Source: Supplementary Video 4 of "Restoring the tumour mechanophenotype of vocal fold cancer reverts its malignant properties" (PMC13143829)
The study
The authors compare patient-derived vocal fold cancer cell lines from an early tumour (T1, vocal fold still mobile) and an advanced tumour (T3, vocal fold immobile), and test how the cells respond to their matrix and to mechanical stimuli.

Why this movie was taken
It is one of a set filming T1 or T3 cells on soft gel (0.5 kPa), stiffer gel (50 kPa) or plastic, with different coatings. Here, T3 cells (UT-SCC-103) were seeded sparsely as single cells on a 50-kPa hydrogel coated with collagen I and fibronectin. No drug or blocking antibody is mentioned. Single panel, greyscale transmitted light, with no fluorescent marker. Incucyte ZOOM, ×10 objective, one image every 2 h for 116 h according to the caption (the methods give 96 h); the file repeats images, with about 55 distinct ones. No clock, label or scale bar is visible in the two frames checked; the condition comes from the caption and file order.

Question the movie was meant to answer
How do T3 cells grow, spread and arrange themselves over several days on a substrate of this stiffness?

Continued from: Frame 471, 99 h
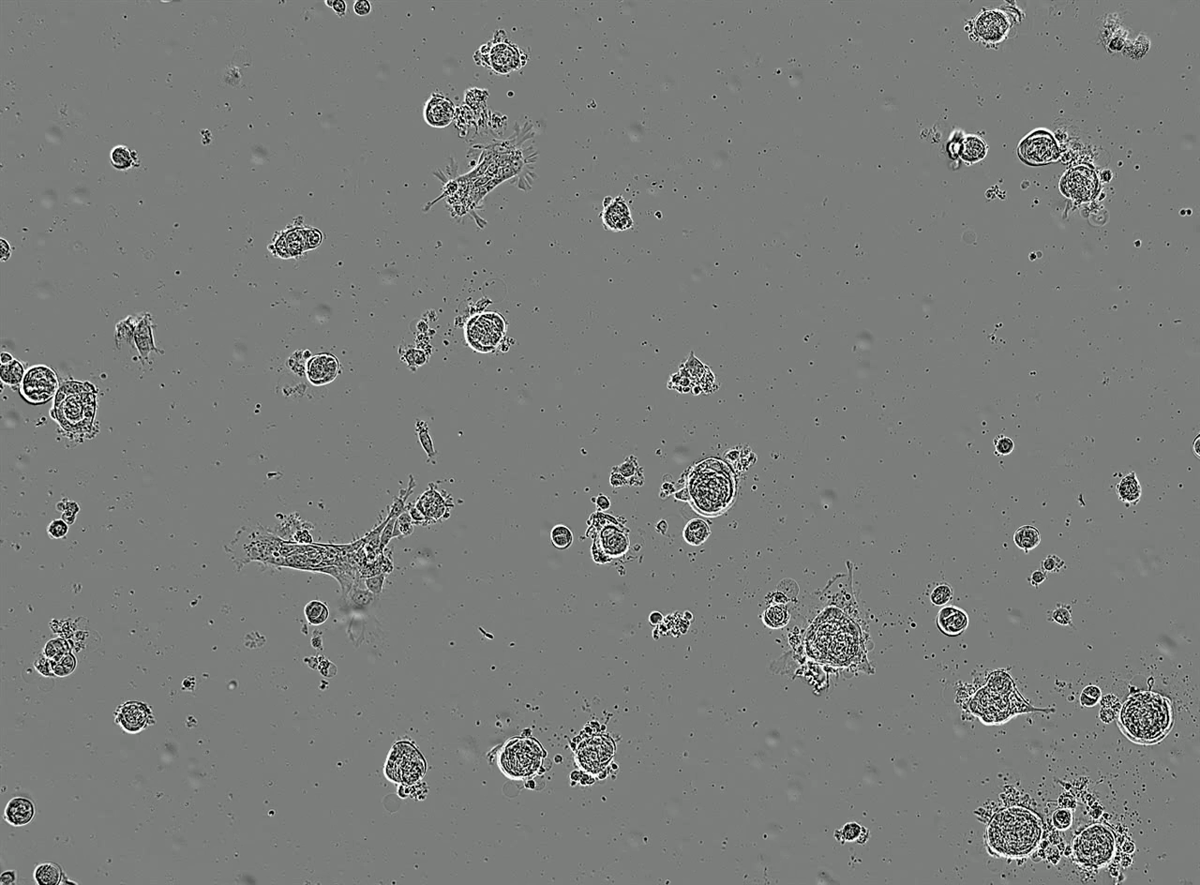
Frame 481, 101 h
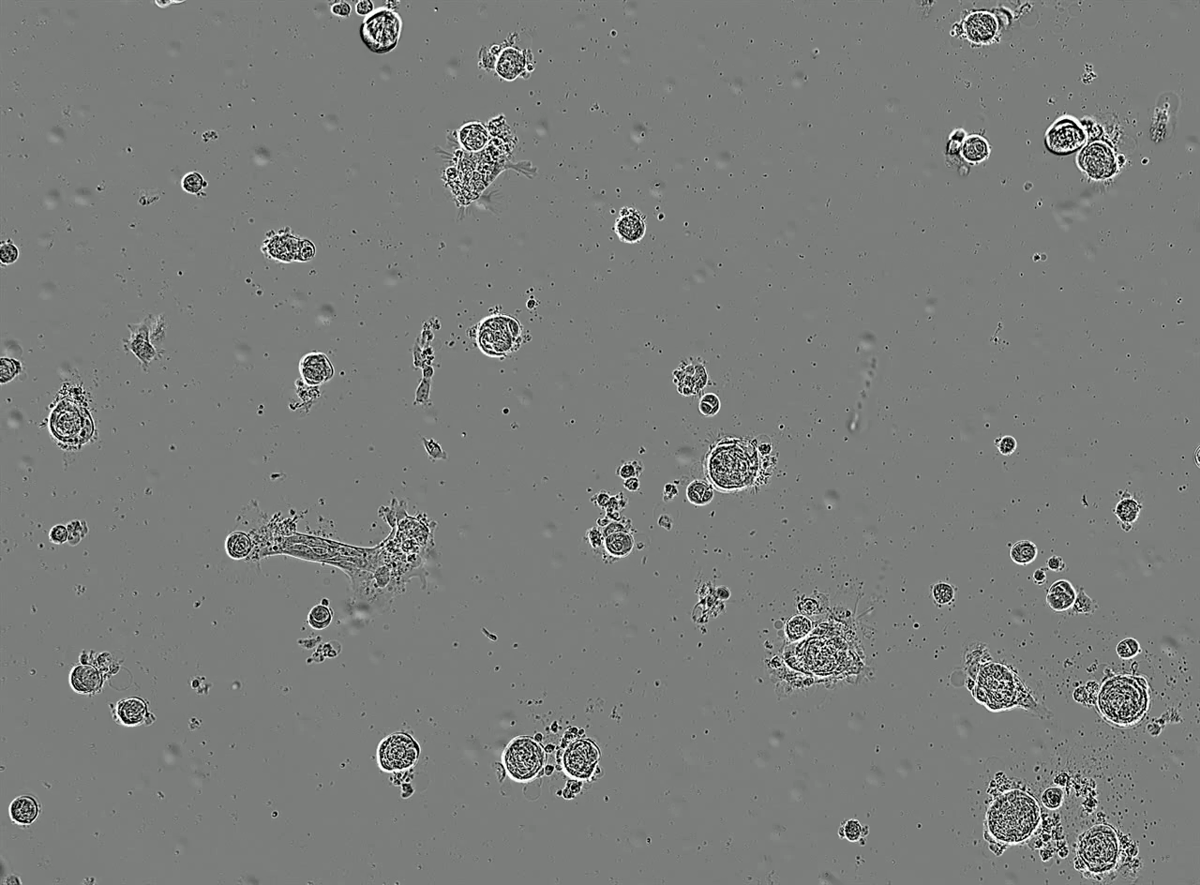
The T3 aggregates are partly trading spread shape for captured neighbours. Left of centre, the three-armed sheet takes the granular cluster into its right end, while its left arm shortens and a smooth ball now sits at the tip, either recoiled cells or a newcomer. The middle stays a taut band, so both ends probably still hold the matrix. The upper-central group loses most of its radial processes and becomes granular as the adjacent ball settles against or onto it, probably through contraction with adhesion release.

The large lower aggregate withdraws its tall process but broadens a low fringe and touches its neighbouring ball, whose outline stays distinct: contact again precedes any mixing. The pointed lower-right aggregate shortens its process and no longer shows a separate inner mass, suggesting integration or overlap.

Matrix hold remains weak in round units. At far left, the ball leaves its flattened partner, and one of a lower-right pair vanishes while a similar ball appears beside a small spread cell, fitting detachment and resettling.

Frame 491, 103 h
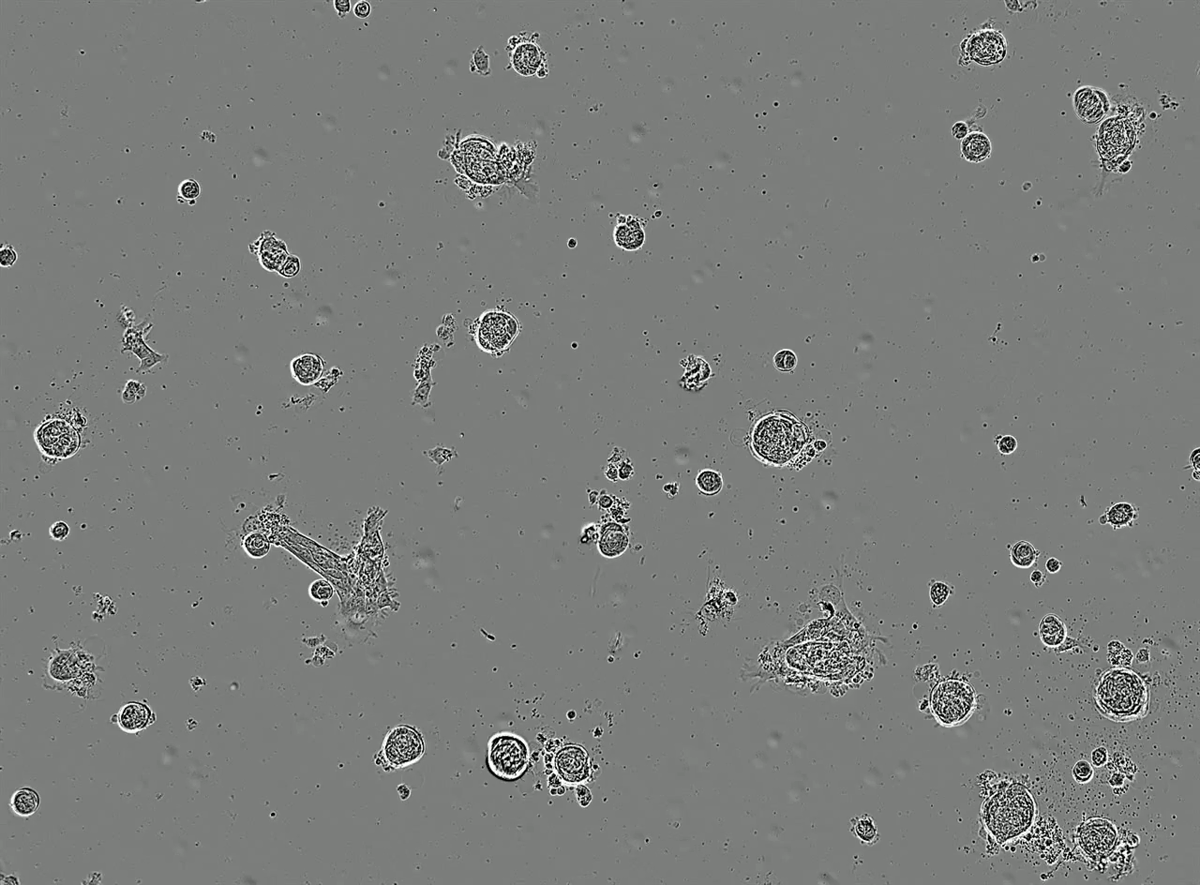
The T3 aggregates are again split between strong spreading and weak, ball-like attachment. The large lower-right aggregate spreads widest, extending fringed lamellae from both flanks. The smaller ball's outline is no longer visible, so it has flattened, been covered or begun mixing. Left of centre, the sheet swings its right arm down into a tall triangle that now reaches a ball below. Its band stays straight, as expected under tension between two anchored ends.

Nearby, the pointed aggregate loses its process and shifts as a sphere, consistent with release and contraction. The big right-hand ball travels away from the ball it touched, so that contact had not become firm cohesion.

Detachment gains support: a small ball with a curved internal partition disappears and a similarly marked one appears on bare matrix. Two balls with thick, dark-edged outlines at 101 h have since vanished or shifted. One of the lower-centre balls now looks like this, perhaps because it is lifting off the gel.

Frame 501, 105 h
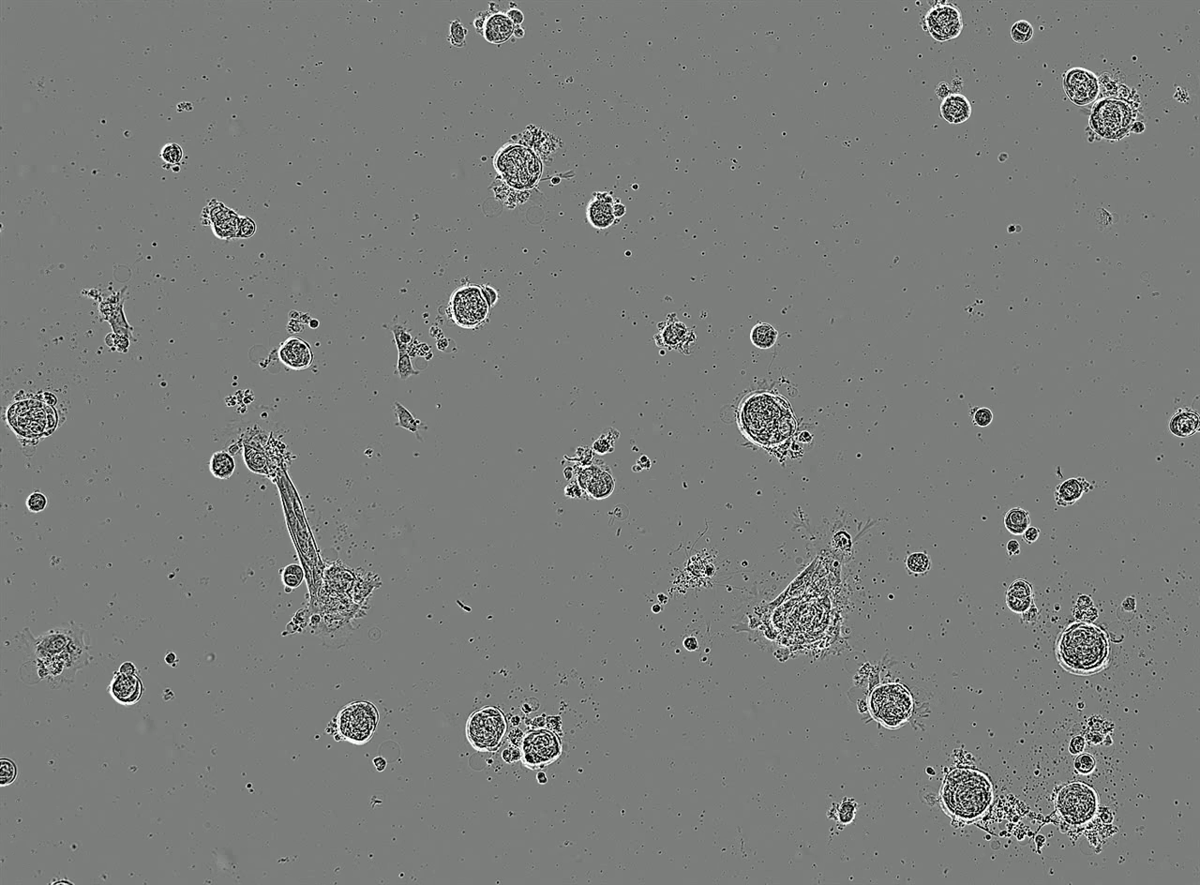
The T3 sheet left of centre is dividing its mass between two attached ends. Its free upper right arm has gone, the upper cells have moved further away, and elongated cells form a longer, narrower band between the ends. Opposing traction with intact junctions would explain this, and the bridge could later rupture.

The large lower-right aggregate polarises rather than spreading wider: it loses much of its right fringe and draws up toward a small round cell with branching processes at its apex, either a leading cell or one tethered there. A rounded core persists inside, so mixing remains incomplete.

Elsewhere contraction prevails. The upper-central group compacts into a ball with granular cells on its flanks, and the upper-right aggregate withdraws its tail without fusing with its partner.

The dark-edged lower-centre ball stays put relative to its neighbours and loses that outline, so the lift-off suggestion is weakened. Another smooth ball near the centre does disappear. The field itself shifts, so common displacement is not migration.

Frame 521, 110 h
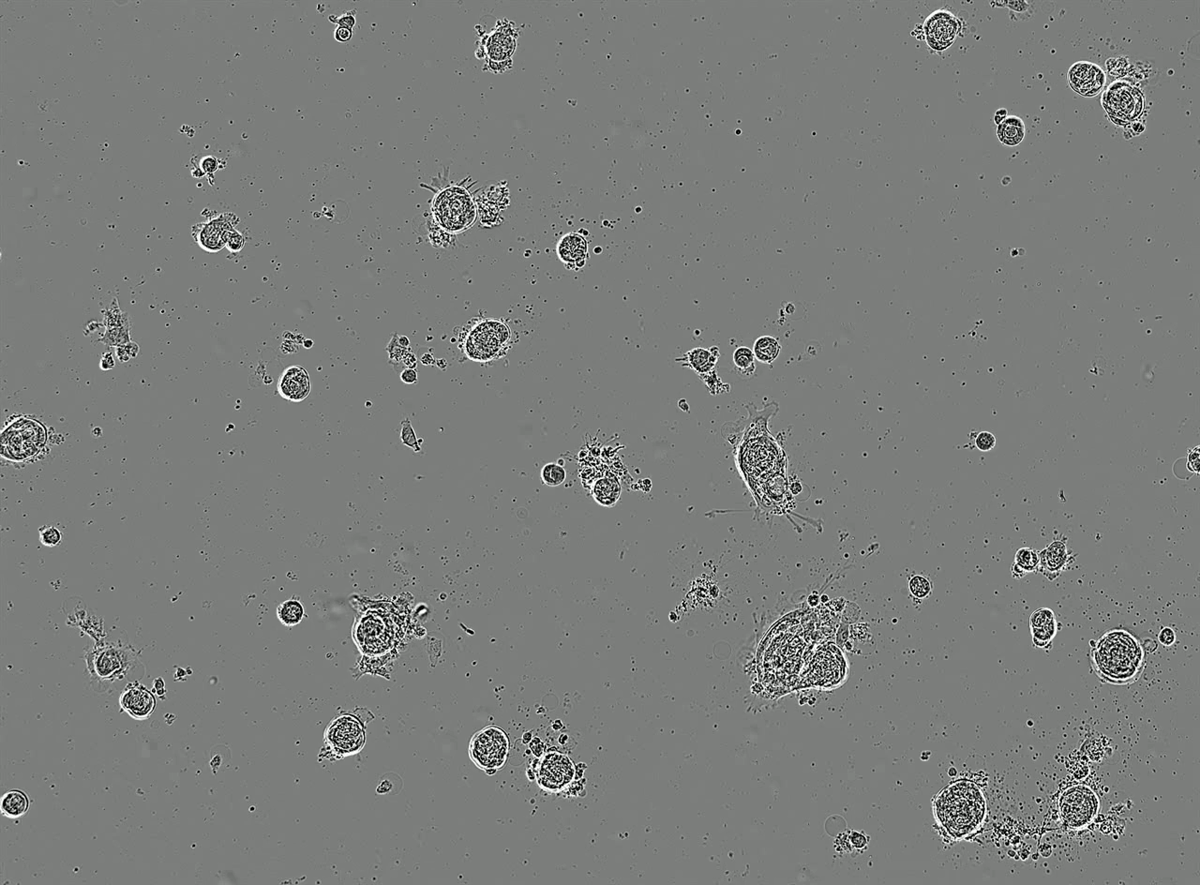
The T3 aggregates are regaining matrix traction in places, but the stretched sheet left of centre has lost it at one end. By 108 h its long band has gone and one compact, ragged group lies at the lower end, most simply because the upper adhesions released and actomyosin tension pulled those cells in. Junctions mostly held, so the bridge rupture suggested earlier did not occur, although loose balls nearby may be shed cells.

The large ball right of centre does the reverse: long smooth and weakly held, it elongates by 108 h, then has a lamella at one end and thin, straight processes at the other by 110 h. Its roundness therefore did not mean lost spreading capacity. The polarised aggregate below it captures the neighbouring ball by 108 h and spreads into a broad dome by 110 h. A sharp internal boundary remains, so adhesion and a shared outline again precede mixing.

The upper-central group regrows radial processes, while a smooth ball disappears near the top right, again fitting detachment.

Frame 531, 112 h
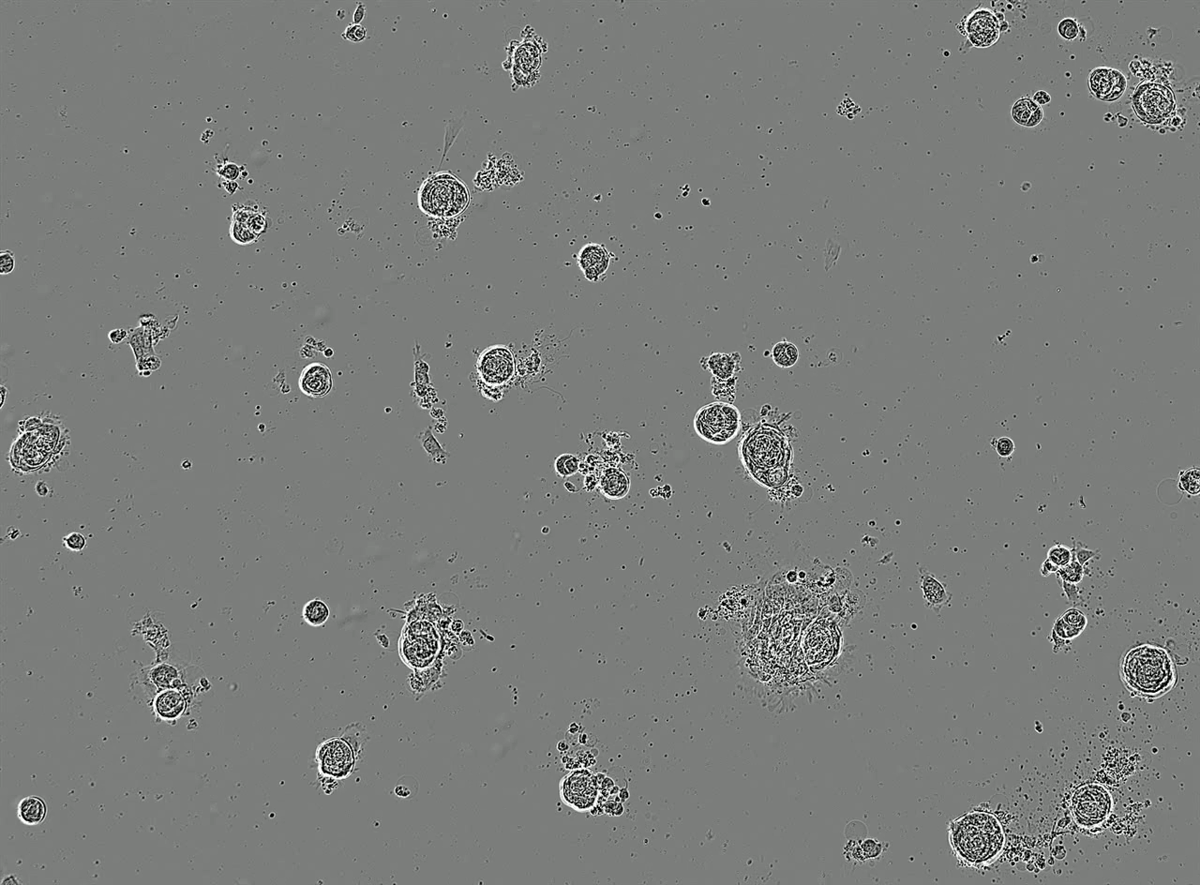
The T3 aggregates still shift grip in opposite directions side by side. The large dome-shaped aggregate spreads flattest: its bright outline fades into a thin, radially fringed sheet that reaches the granular cluster beside it, so matrix adhesion is outpulling cortical tension there. Its captured core stays distinct, so mixing is still incomplete. Its neighbour above does the reverse, losing its lamella and straight processes and rounding up within 2 h, probably as adhesions release under actomyosin contraction.

A smooth ball vanishes beside the ragged lower-central aggregate, while one of similar or slightly larger size appears against that rounding neighbour, fitting detachment and resettling, though identity is unproven. Contact there is not yet fusion.

The upper-central group trades its radial processes for one long, thin extension and separates from its granular companion. The ball below it also shifts away from granular material on its flank, suggesting that such cells adhere weakly to compact cores.

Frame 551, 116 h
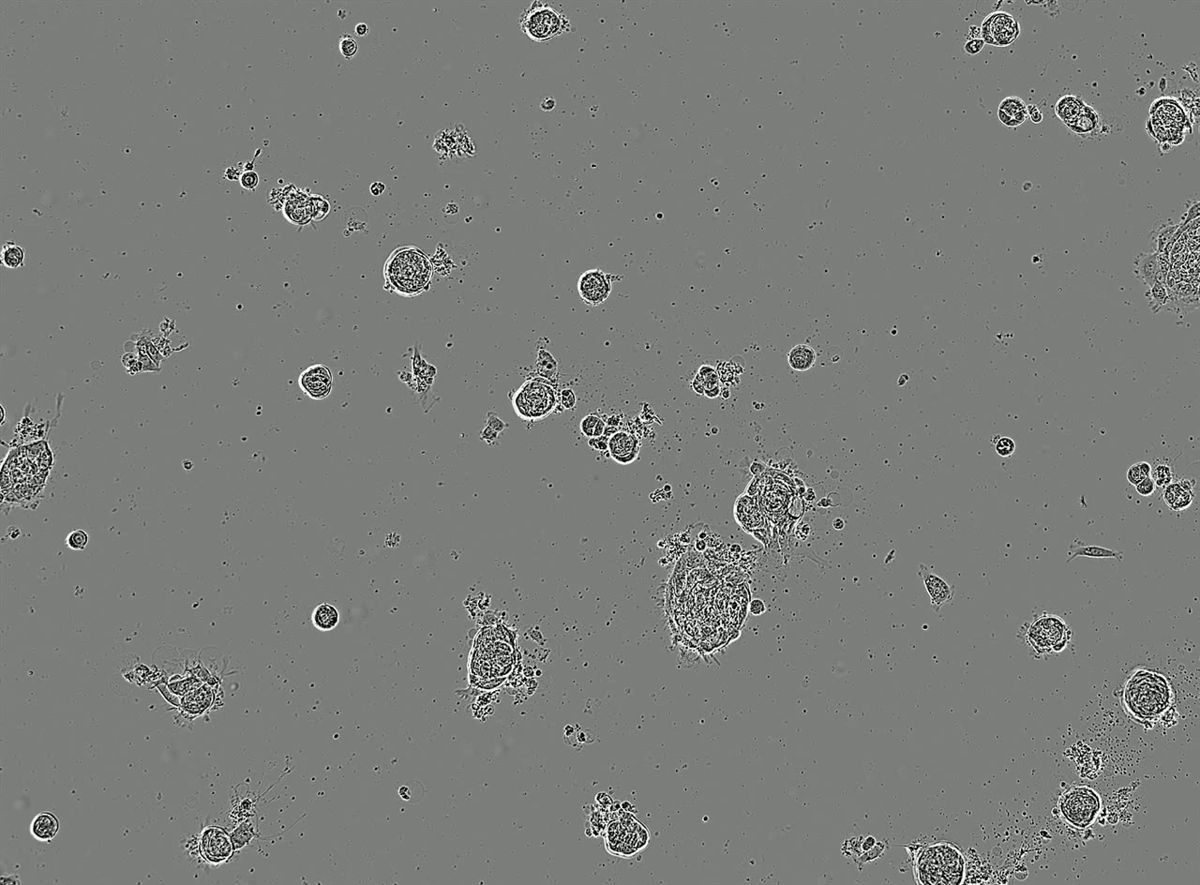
The T3 cells finish the film as separate, motile aggregates rather than a sheet, with cohesion usually dominant but matrix grip never lost. The large, flat aggregate draws into a sharper oval while keeping short radial processes, and its captured core is no longer distinct, so delayed mixing is likely, though overlap could hide a boundary. Its neighbour above and the ball it was touching share an outline by 116 h and spread together, but the ball remains a visible lobe: again adhesion precedes mixing.

Traction also breaks contacts. The slender chain left of centre has split in two by 114 h, and at lower right a spread cell at a group's tip is replaced by a lone spindle beside a rounded ball. The upper-central group travels away from its thin extension, suggesting that this was a trailing anchor or separate cell, not a leading process.

A lower-left ball crawls away from long, fine processes, probably retraction fibres, and a broad island enters at the right edge. Most matrix remains bare.

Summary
The T3 cells behaved as adhesive, contractile units in which integrin-based grip on the matrix competed with cell–cell cohesion and cortical tension. Those mechanisms are inferred, because no molecule was labelled. At 0 h, mostly single, partly spread cells were scattered over the gel. By 15–30 h, probable divisions and encounters had produced small cohesive islands, while some cells fragmented. From about 40 h, groups grew largely by migrating into one another, and by 59–65 h many had rounded into compact aggregates.

Compaction was reversible throughout. Groups flattened, sent out lamellae, crawled and re-rounded within hours, as in the stretched sheet left of centre at 99–105 h, which lost its grip at one end by 108 h. Contact often led to fusion, but mixing lagged or failed. By 114–116 h, separate cell bodies had roughly halved in number, from about 94 to 47, while the area they covered rose only from about 8% to 14%. Some were smooth balls and others broad, flat islands, and most matrix remained bare.

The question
The movie answers the question partly. On this 50-kPa coated gel, T3 cells arrange themselves into separate, motile, often rounded aggregates rather than a continuous sheet: compare 0 h with 65, 91 and 116 h. Spreading is local and temporary, clearest in the upper-central group at 91 h, the sheet at 101 h and the flat islands at 116 h. Growth is less certain. Covered area less than doubles, while division, merging, death, detachment and traffic across the field edge all contribute, and overlapping cells in balls cannot be counted.

The study's companion movies give context. With the same coating, T3 cells on 0.5-kPa gel stay small, mostly round singles and little clusters, and on plastic they grow into a nearly confluent layer. T1 cells on this same gel build broader, flatter islands. Substrate and tumour stage therefore probably both matter, but these are single movies, and plastic differs from gel in more than stiffness.

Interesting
1. Smooth balls vanish while similar ones appear on bare matrix (67–70, 89–95 and 101–103 h), and a few show thick, dark edges as if lifted off the gel. Aggregates may detach and resettle, a possible route for spread as clusters. Confidence is moderate to low, as identity is lost between images. Imaging every few minutes with mixed nuclear colours and collecting floating clusters would test it.

2. Captured aggregates keep internal boundaries for hours (86–91 and 110–112 h). Dense, solid-like cores may slow mixing after adhesion; in other spheroids, dense outer layers and abundant matrix go with slower fusion (PMC7387529). Confidence is moderate, since overlap can mimic or hide boundaries. Confocal imaging of differently labelled aggregates, with E-cadherin blocking or myosin inhibition, would separate adhesion from rearrangement.

3. Balloon-like vacuolation recurs. A cell above the centre appears to carry clear compartments from 0 to about 78 h, the giant cell fills with them by 13–15 h and is then lost, and a third cell remodels them from about 53 to 97 h and is gone by 99 h. Sustained vacuole swelling that sometimes ends in rupture is plausible; in other cancer cells, macropinosome-derived vacuoles can coalesce before the membrane ruptures (PMC4329815). Small multicellular cysts or earlier engulfment remain possible, so confidence in the mechanism is low. Membrane, nuclear, fluid-uptake, lysosomal and death dyes would distinguish them.

